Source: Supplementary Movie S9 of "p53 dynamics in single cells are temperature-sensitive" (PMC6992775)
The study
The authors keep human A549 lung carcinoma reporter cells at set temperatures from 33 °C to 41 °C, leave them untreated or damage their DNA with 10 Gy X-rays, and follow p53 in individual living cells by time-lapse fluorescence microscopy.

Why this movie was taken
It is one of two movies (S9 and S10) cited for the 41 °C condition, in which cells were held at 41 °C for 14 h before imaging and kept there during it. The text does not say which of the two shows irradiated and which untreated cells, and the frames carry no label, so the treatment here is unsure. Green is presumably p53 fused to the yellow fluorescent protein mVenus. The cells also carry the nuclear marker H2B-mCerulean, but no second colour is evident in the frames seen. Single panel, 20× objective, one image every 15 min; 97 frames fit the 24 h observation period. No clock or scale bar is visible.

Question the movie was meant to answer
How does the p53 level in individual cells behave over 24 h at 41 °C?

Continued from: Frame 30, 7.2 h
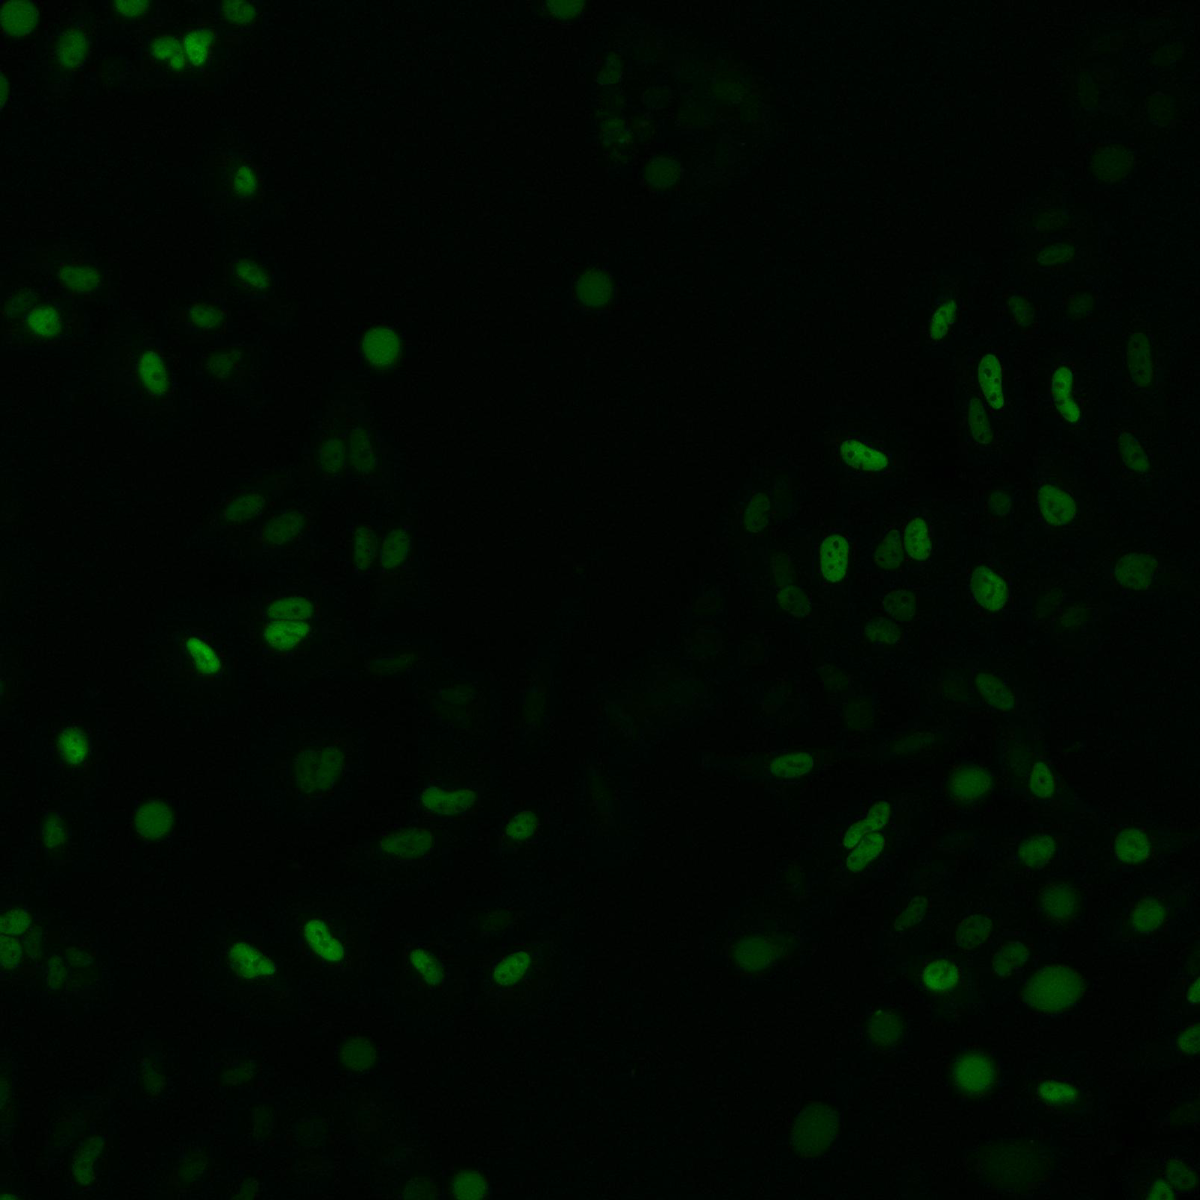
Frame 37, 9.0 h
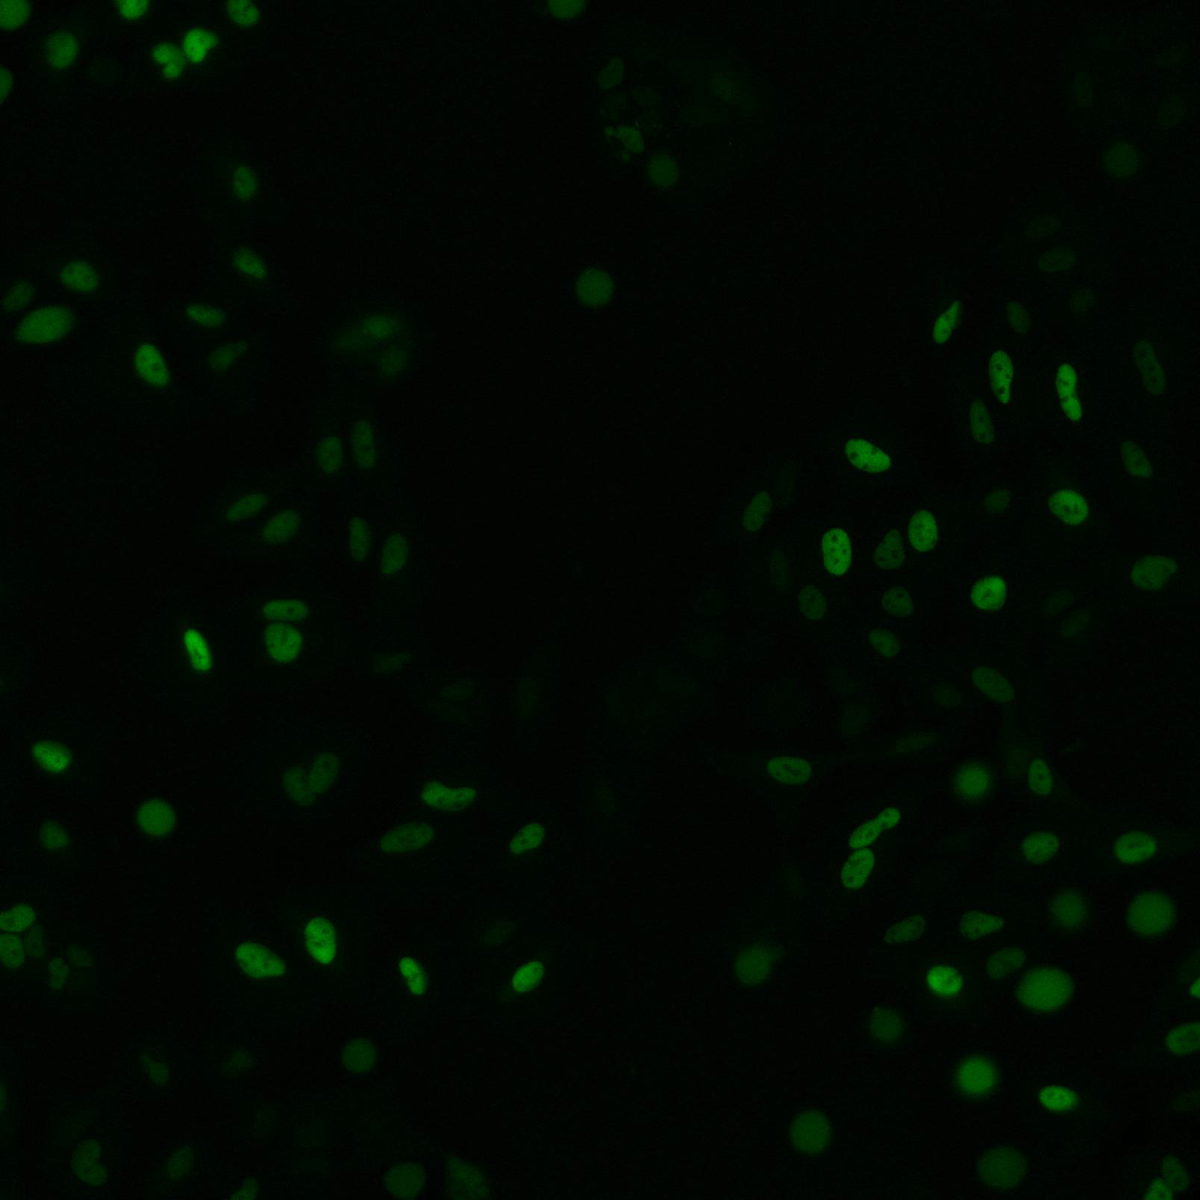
At least two stalled spheres now leave their rounded state, so the arrest I described at 7.2 h is not permanent in every cell. The isolated sphere beside the left-hand island, round for just under 4 h, breaks into irregular lobes by 7.5 h, then flattens and dims; by 9.0 h it is a spread area with several patches of p53 above a fainter background. Such respreading argues against simple apoptosis, which usually leaves shrunken fragments. I favour mitotic slippage or failed cytokinesis, with p53 re-entering nuclei that re-formed around scattered chromosomes, but without a chromatin signal two overlapping daughters remain possible. A second sphere, at the lower edge, blebs at 7.8 h, spreads into a dim angular sheet within 15 minutes and is faintly granular by 9.0 h, which fits the same slippage.

Entry continues: p53 floods one cell in the lower right-hand island by 7.5 h, and that cell has rounded up by about 8.5 h; another cell in the left-hand group fills out between 8.8 and 9.0 h. Several older spheres remain single, so exit still looks slow or blocked in them.

Interphase p53 is level on average, with neighbours largely keeping their rank and no shared pulse. About a quarter of nuclei still gain more than 10% and a few are already well past their peak.

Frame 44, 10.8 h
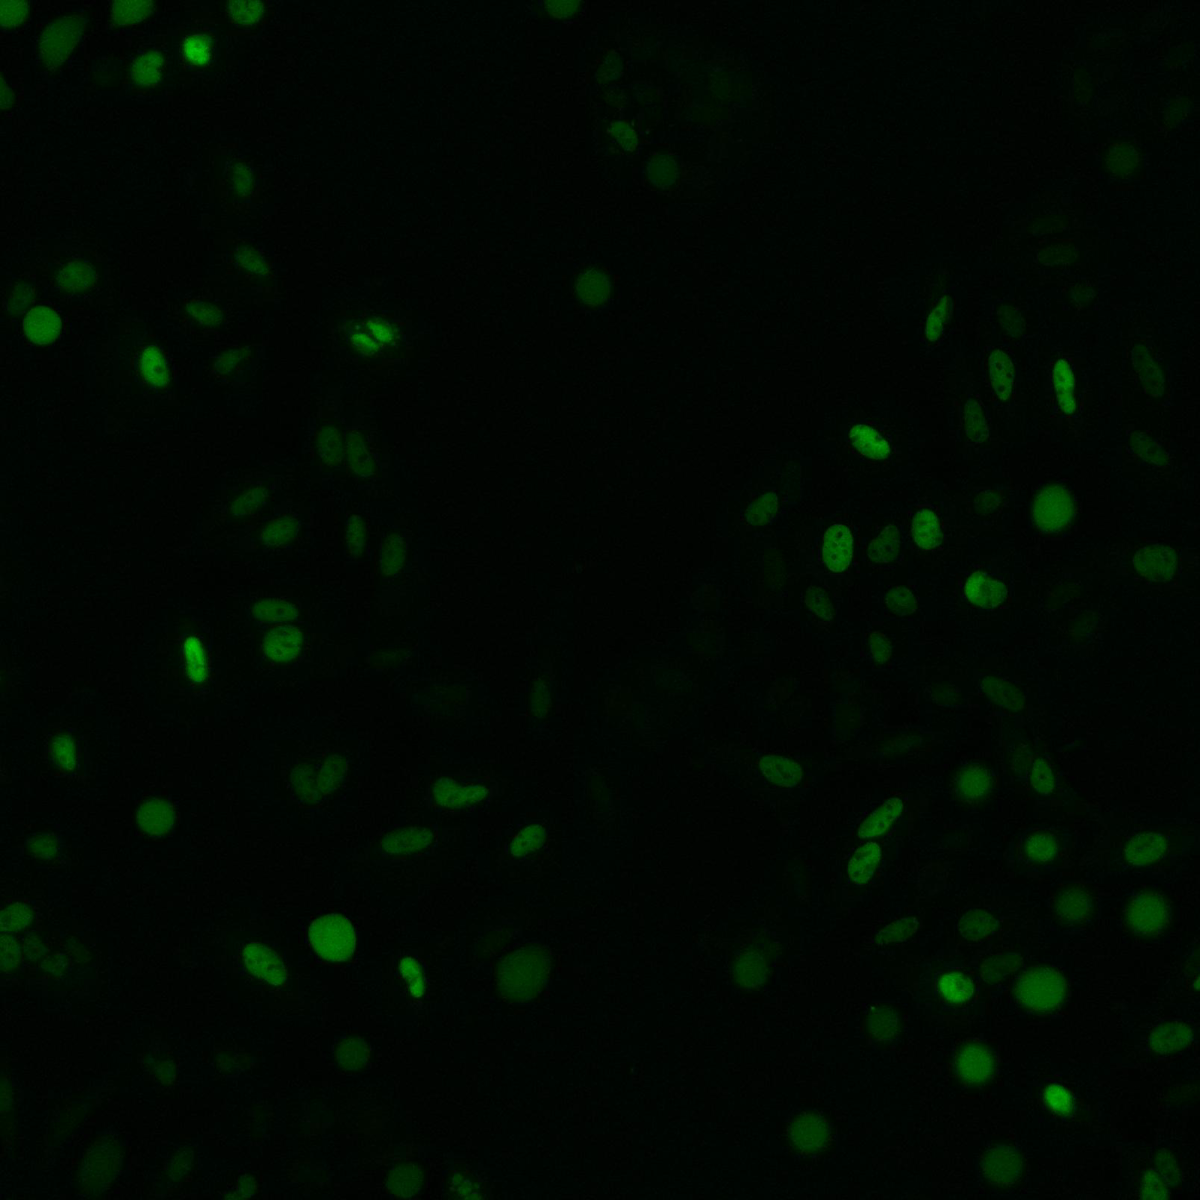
Cells are still entering mitosis faster than they leave it. In the lower-left group, p53 escapes one nucleus between 9.5 and 10.0 h, fills a broad, angular cell, and that cell draws into a sphere by 10.8 h. A cell in the right-hand island repeats this from about 10.2 h. A third, from 10.5 h, turns large and dim, as expected when nuclear p53 is diluted through the whole cell rather than degraded. Many older spheres remain unchanged, so those could be arrested or already dead.

The respread cell beside the left-hand group strengthens my reading of nuclear re-formation: its patches sharpen into two bright bodies with small specks nearby, probably micronuclei, though two daughters remain possible. The sheet at the lower edge turns from fine grains at 9.0–9.5 h into a cluster of fewer, larger and brighter p53 bodies by 10.8 h, inside a cell that stays attached. That favours growing micronuclei after slippage over apoptotic fragmentation.

One pinched nucleus smooths back into an oval, supporting reversible reshaping. Interphase p53 is level on average, but individual nuclei now part ways: about a fifth gain more than 10%, a similar share lose as much, and the rest hold. There is no shared pulse.

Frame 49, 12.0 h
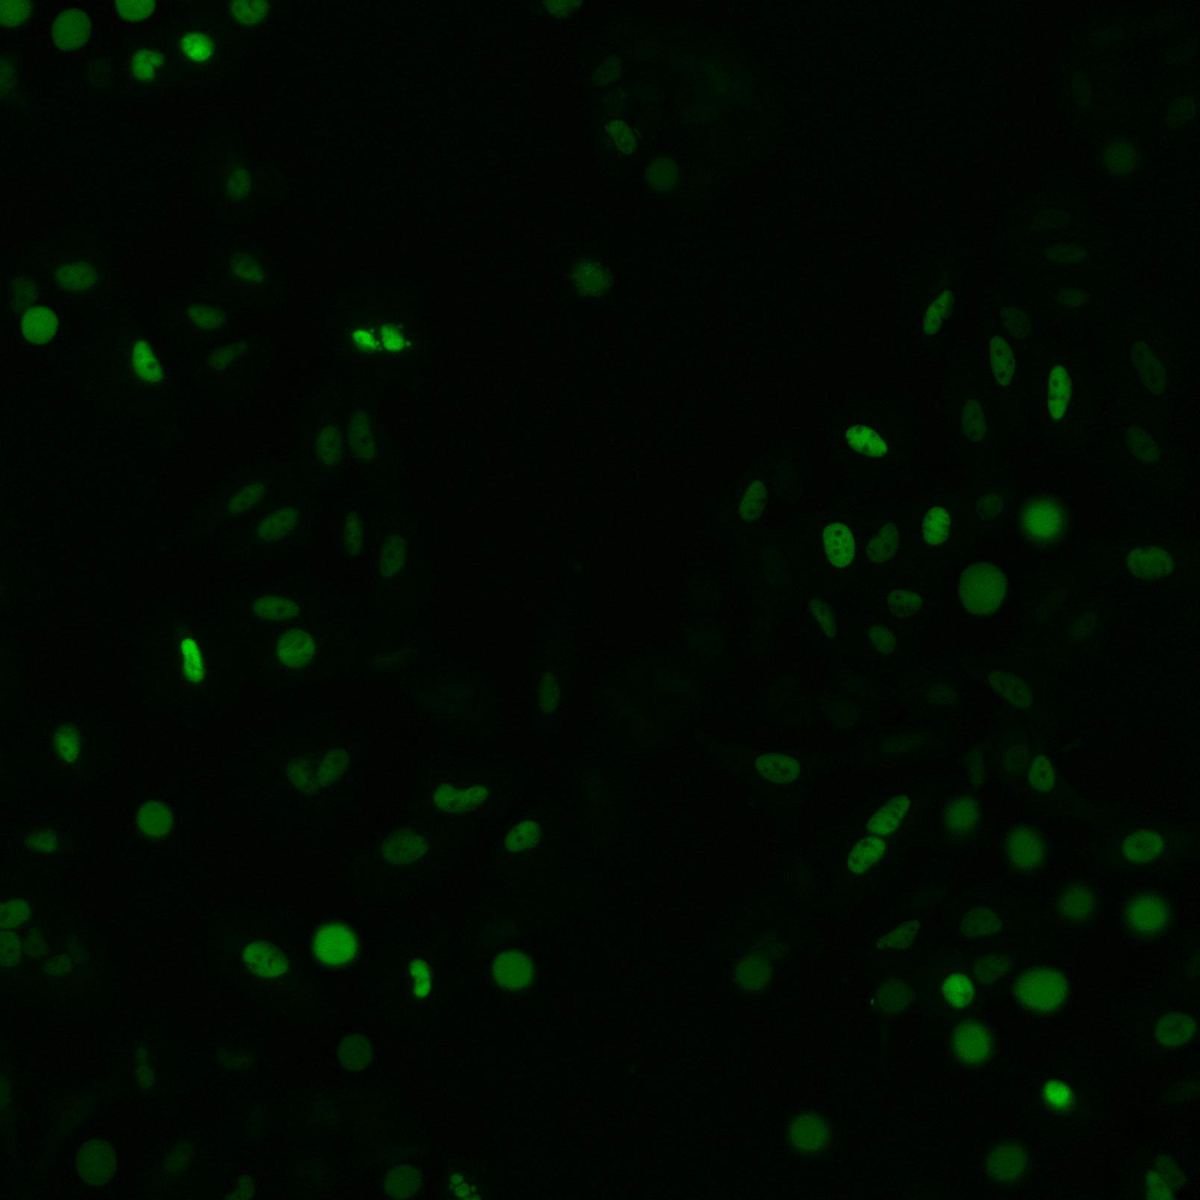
Mitotic entry stays fast while exit is slow and often abnormal, which points to trouble after nuclear envelope breakdown rather than before it. In the right-hand island, p53 leaves one compact nucleus by 11.0 h and a second, indented one by 11.5 h, each within one 15-minute interval. Both cells first look broad and dim, then become brighter spheres over about 30 minutes as they round. Three cells at the lower and upper left also finish rounding.

Between the two new entrants, a sphere that had been round for well over 7 h becomes lobed at 11.2 h and extends a process. By 11.8 h a thin, dim, nucleus-like body lies beside a smaller round remnant. This could be a very unequal division, although a neighbour emerging from underneath is possible. Another sphere nearby flattens and dims, probably slipping out of mitosis, and the isolated one in the gap turns ragged by 12.0 h, which suggests blebbing during exit or death.

The respread cell's two bright bodies draw apart and become more compact, so dying nuclei now rival my re-formation reading. Most interphase nuclei change little in this short interval, but about a quarter of those followed from the start have now lost at least a fifth of their own peak p53.

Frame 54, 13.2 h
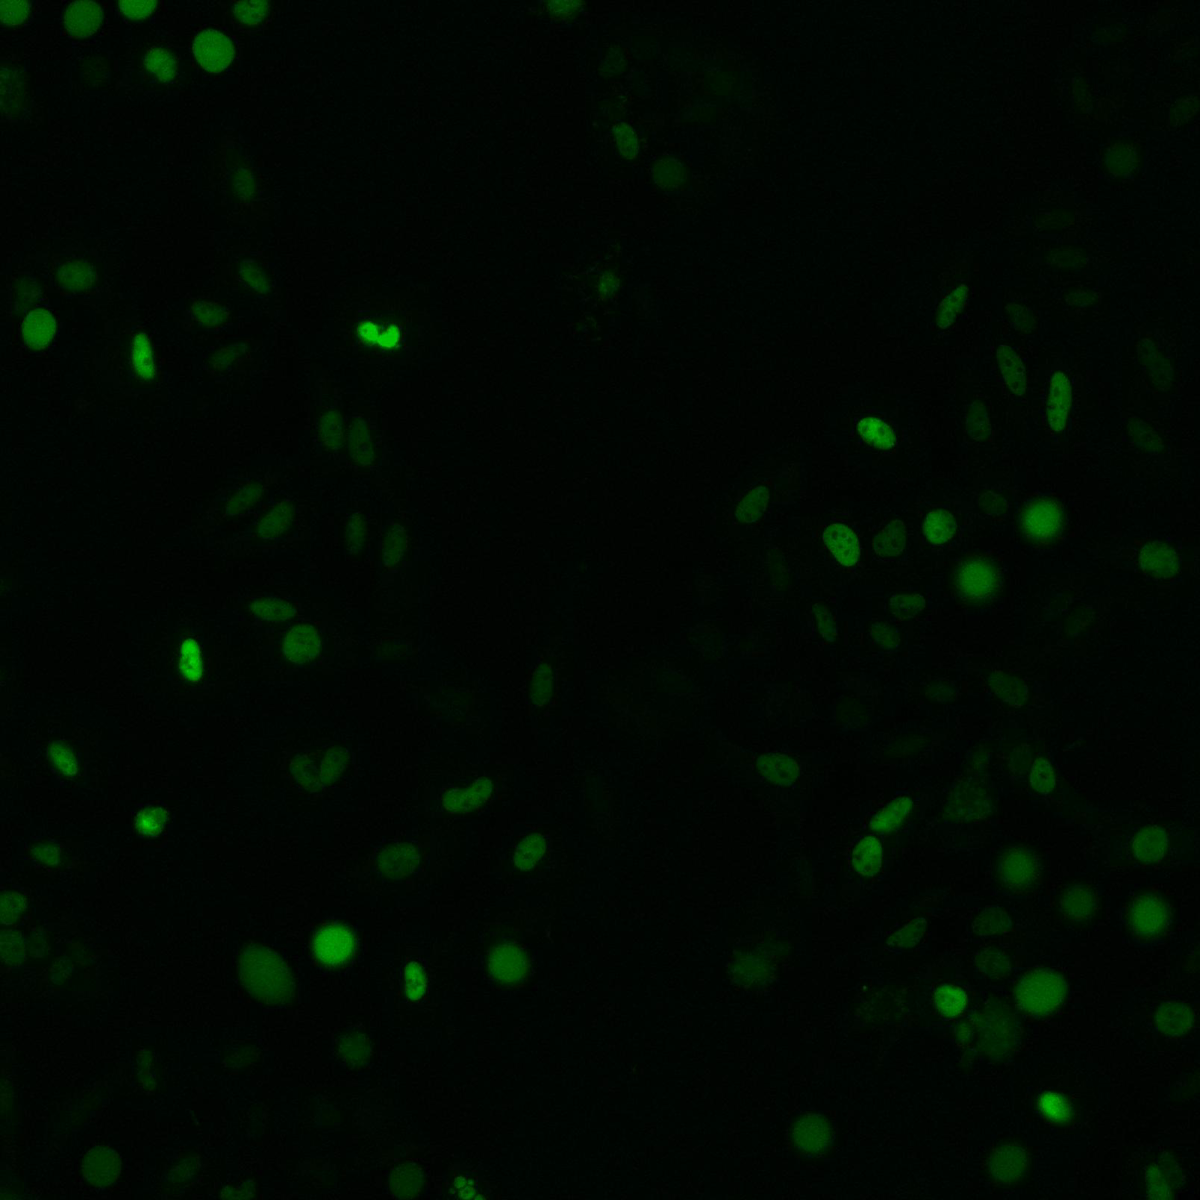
Mitotic exit is now catching up with entry, but it looks like exit without division. In the lower right-hand island, one sphere flattens between 12.2 and 12.8 h into a dim, angular, spread cell. Another throws out blebs by 12.8 h, then settles into a broad patch by 13.2 h. A dimmer neighbour also spreads. None yields two clear daughters, so slippage is likely: cyclin B probably drains away until the cell re-adheres despite an unsatisfied spindle checkpoint. In two of these cells the diffuse p53 already turns faintly granular by 13.0–13.2 h, the first sign that it may be gathering into small compartments rather than one nucleus.

Other exits look more like death. The isolated ragged sphere collapses to a small remnant among scattered specks. Two spheres in the left-hand and lower-left groups, round for several hours, roughen at 12.5–12.8 h without spreading. The respread cell's two bodies condense into touching, smooth, very bright masses, but the cell around them remains spread, so I cannot choose between dying nuclei and re-formed ones that concentrate p53.

Entry continues: p53 floods one cell at the upper left by 12.8 h and another at the lower left by 13.0 h. One dumbbell nucleus smooths into an oval. Interphase p53 is drifting down in many nuclei: about two in five now sit at least a fifth below their own peak.

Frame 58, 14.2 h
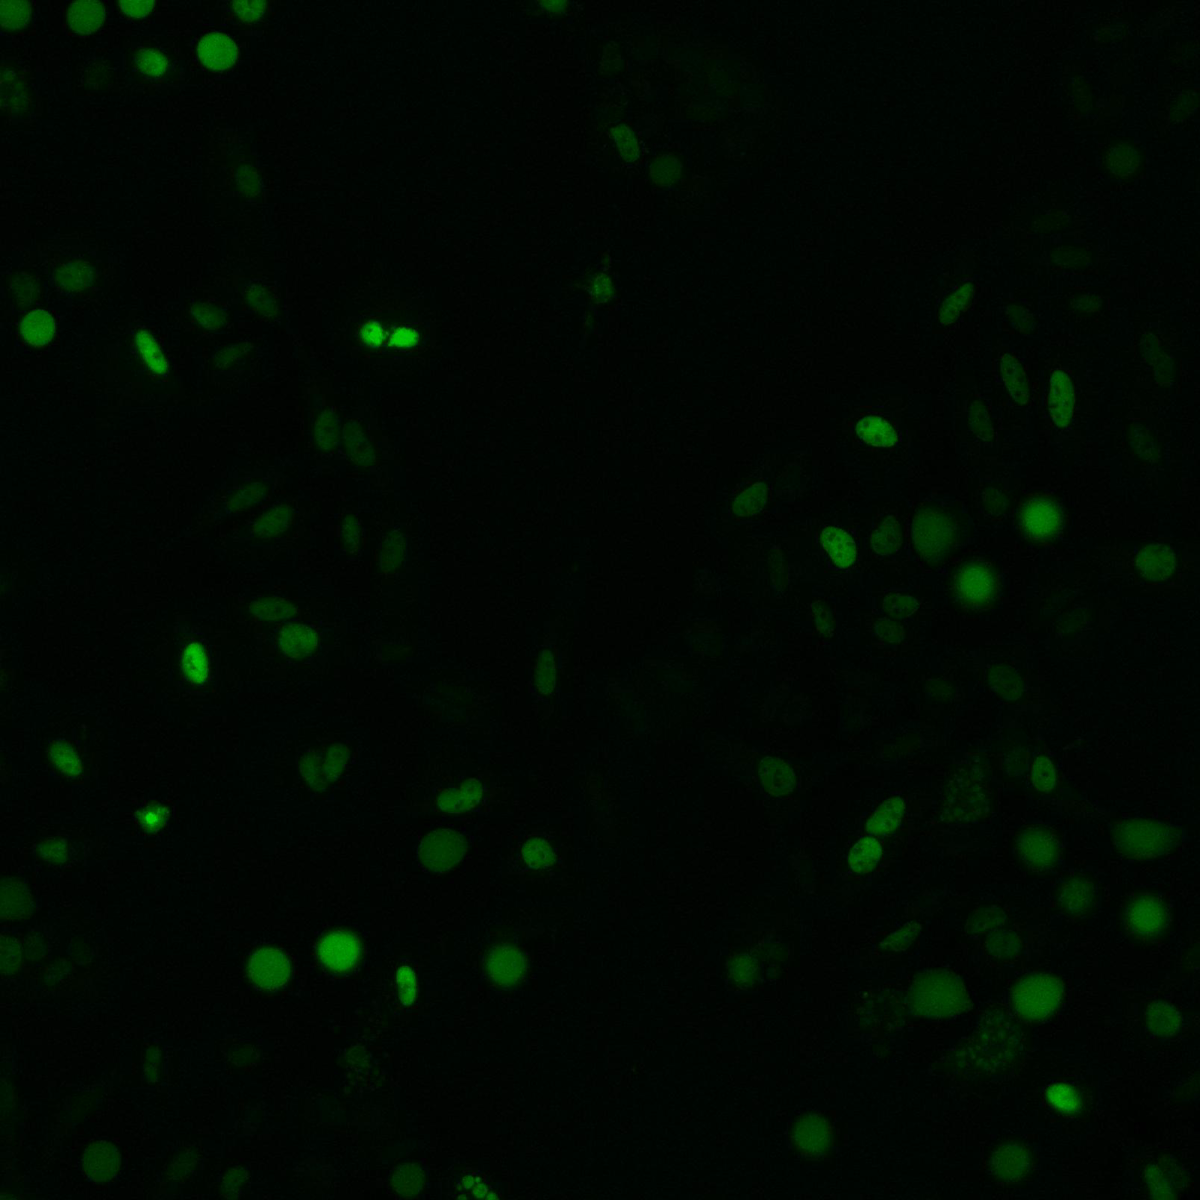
Cells that slipped out of mitosis now appear to be rebuilding many small nuclei instead of one. In the lower right-hand island, the grains in the dim, spread cells sharpen into fields of fine, separate p53 specks, and a third spread cell turns granular too. Probably nuclear envelopes are closing around scattered chromosomes and importing p53, which strengthens the slippage reading; without a chromatin signal, p53 aggregates or autofluorescent vesicles remain possible. The roughened sphere at the lower left behaves differently: it stays rounded, sheds small bodies around itself from 13.8 h and is a dim core among scattered specks by 14.2 h, so apoptotic fragmentation is likelier there.

Mitotic entry continues as a cluster: p53 floods five cells, one by 13.8 h, one by 14.0 h and three between 14.0 and 14.2 h. Older spheres mostly stay single, so the fault still lies after entry.

The cell at the left that rounded near 4 h and roughened at 12.8 h shrinks to a pointed outline around an intense core, probably dying after roughly 9 h of arrest. The bright touching pair separates and one body changes shape, which argues against dead, condensed nuclei. Interphase p53 shows no shared pulse, only small losses in some nuclei.

